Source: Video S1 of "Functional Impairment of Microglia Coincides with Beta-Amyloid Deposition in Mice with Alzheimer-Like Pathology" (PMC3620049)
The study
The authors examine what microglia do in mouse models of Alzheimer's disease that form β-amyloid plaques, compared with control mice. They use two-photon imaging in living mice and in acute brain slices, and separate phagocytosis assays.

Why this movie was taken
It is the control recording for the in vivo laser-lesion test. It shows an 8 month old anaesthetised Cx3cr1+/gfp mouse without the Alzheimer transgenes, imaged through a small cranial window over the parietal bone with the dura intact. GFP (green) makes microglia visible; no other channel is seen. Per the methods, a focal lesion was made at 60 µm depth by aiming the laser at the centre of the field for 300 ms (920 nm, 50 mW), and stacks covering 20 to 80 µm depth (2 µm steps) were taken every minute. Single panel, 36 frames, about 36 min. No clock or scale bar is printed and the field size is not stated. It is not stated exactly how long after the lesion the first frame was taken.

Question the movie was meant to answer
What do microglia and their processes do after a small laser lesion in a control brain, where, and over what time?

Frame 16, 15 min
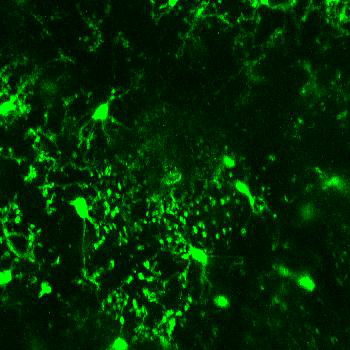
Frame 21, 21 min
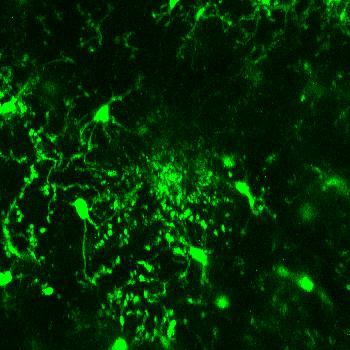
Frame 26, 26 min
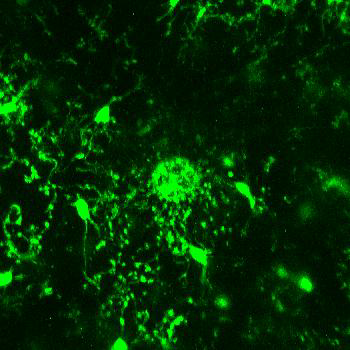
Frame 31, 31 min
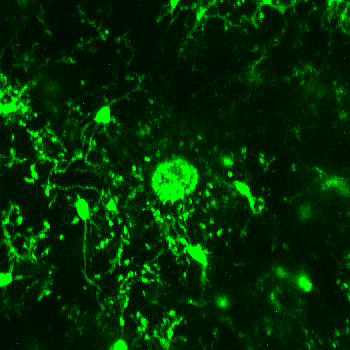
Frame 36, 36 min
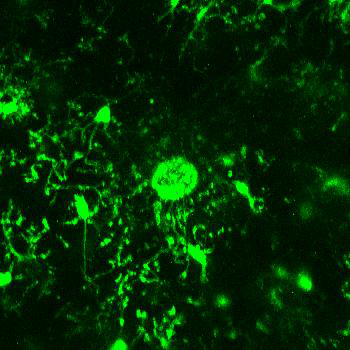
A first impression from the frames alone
Tips cover the core first; a sharp, fixed, near-circular rim well outside the core appears afterwards. Seen: fine tips fill the site at 19-22 min without a hollow ring. By 25-29 min they become a nearly round disc with a rim, clearly wider than the original speckled core, and its diameter then barely changes while it fills and smooths. Inference: the final boundary may mark a second surface, such as the edge of permeabilised tissue or a place where tips adhere to each other, rather than the visible core. A shell seen in depth projection could also look filled from the start, so the order needs 3D data.

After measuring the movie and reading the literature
Microglial tips pack into a round disc
After one tiny laser wound in a living control mouse brain, microglial process tips packed over the wound and within about five minutes formed a sharp round disc two to three times wider than the visible scar, whose size then changed little.

What cannot be tested comes first. There is one control in vivo lesion, no depth stack, no damage marker and no laser-dose series. The cause of the rim therefore stays open, and 0 of 3 other movies repeat it.

A small laser burn in cortex draws microglial processes to it. Here the burn is visible from the first frame as a speckled oval, 18.6 x 11.5 px at half maximum. By about 25 min it lies within a round green disc. Does the disc have a sharp, fixed border outside the burn, and was the centre covered first?

The border is real in this lesion. From frame 26 to 36 the diameter changes little at four thresholds, for example 47.1 to 45.9 px. The edge becomes twice as steep and its scatter with angle falls from 7.0 to 1.5 px. The zone just outside empties (86 to about 51) while the rim brightens. It is not fixed from the start: at a low threshold the mass shrinks from 55.8 to 48.5 px between frames 24 and 36. By the scale bar in Figure 1A, I estimate a disc of about 25 µm around a burn of about 8 µm. Lateral drift ends before the disc forms. Part of the late smoothing is display saturation.

The order is weaker. On average the centre reaches half its rise at frame 19 and the rim zone at 23, but the centre clearly leads in only 4 of 8 sectors. In the south tips arrive from outside; in the east there is no order. The mass already has near-final width at frame 23, so the later event is sharpening and not outward growth. The burn is bright from the start, and a flat movie cannot tell tips entering it from tips passing over it.

In the control slice a hollow ring seems to close inward into an irregular mass, though its radial profile depends on the chosen centre. The Alzheimer-model movies form no disc.

Best explanation: ordinary convergence packing onto damaged tissue. Whether a damage edge or tip crowding sets the radius is untested.

The source paper prints the final disc (Figure 1A) and a response curve (Figure 1B) without describing order or rim. The nearest paper opened, PMC13476746, gives a lesion diameter of 31 µm by 45 min. Left as possibly new is the late sharpening at constant radius, in one lesion. Older containment papers I could not read may already cover it.

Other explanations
The rivals overlap, so the numbers need not sum to 1.

1. A second damage boundary (permeabilised tissue) sets the radius: about 0.35, compatible with the best explanation.
- For: near-circular edge and stable radius despite unequal tip supply.
- Against: no marker; 0 of 3 other movies show it; low-threshold size still shrinks 13% from frame 24 to 36.

2. Tip-to-tip adhesion or crowding sets the radius: about 0.35.
- For: outside zone empties as the rim sharpens.
- Against: no growth after frame 26 although strands still reach the south side.

3. Depth projection makes the centre look filled first: about 0.6 for the order, about 0.1 for the rim.
- For: faint blurred mesh over the core at frames 19-21; S3 closes inward.
- Against: persistently blurred somata suggest a thin optical section (inference).
- Not testable without the stacks.

4. Drift or focus change makes the rim: below 0.05. Lateral drift is small after frame 18 and there is no jump. Slow focus change is not fully excluded, since one soma kept sharpening late.

5. Saturation makes the edge: below 0.05. The plateau holds at four thresholds, but saturation does explain part of the smoothing.

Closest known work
Nearest, opened: PMC13476746. Cx3cr1-gfp/+ cortex laser lesion in vivo, imaged every 5 min for the first hour; lesion diameter 31 ± 2 µm measured by 45 min on maximum projections. Same kind of preparation and similar size; no filling order or rim dynamics in the passages read. Left as new here, in one lesion: the late sharpening at constant radius.

Others opened:
- PMC6513965: autofluorescent injury sphere versus a larger ring-like frontier of processes; that ring is the starting boundary, not the stopping one.
- PMC7769883: ring of processes at 14 min, converged on the core by 30 min; 10 µm annulus scored; velocity plotted by radius and time. No fixed outer rim in the passages read.
- PMC6916289: slice ablation about 10 µm wide, clear area shrinking inward, complete in about 8 min. Matches S3, opposite to core first.
- PMC4424843: autofluorescent sphere 10-15 µm, bulbous endings spread to it.
- PMC5783715: processes 'envelop sites of tissue damage'; front-distance method.

Not read (leads from memory and citations): Davalos 2005, Hines 2009, Uderhardt 2019, which I recall describe containment or cloaking and could already cover the rim.

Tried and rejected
Drift as cause of the rim: rejected; slow focus change unlikely but not fully excluded. Threshold artefact: rejected from frame 26; before that the size depends on threshold. Core-first in every direction: rejected, 4 of 8 sectors. Same disc in S2, S3, S4: not found. The S3 radial profile depends on the chosen centre: hollow and closing about (108,95), but about (98,98) the centre brightens abruptly at frame 21 before the surrounding ring fills, so the closing order in S3 rests partly on the images. A first segmentation failed and was redone. Searches found no paper describing core-first filling followed by a fixed rim; they cover titles and abstracts of open papers only. Not run: single-tip tracking, single-slice profiles, damage markers, dose series.

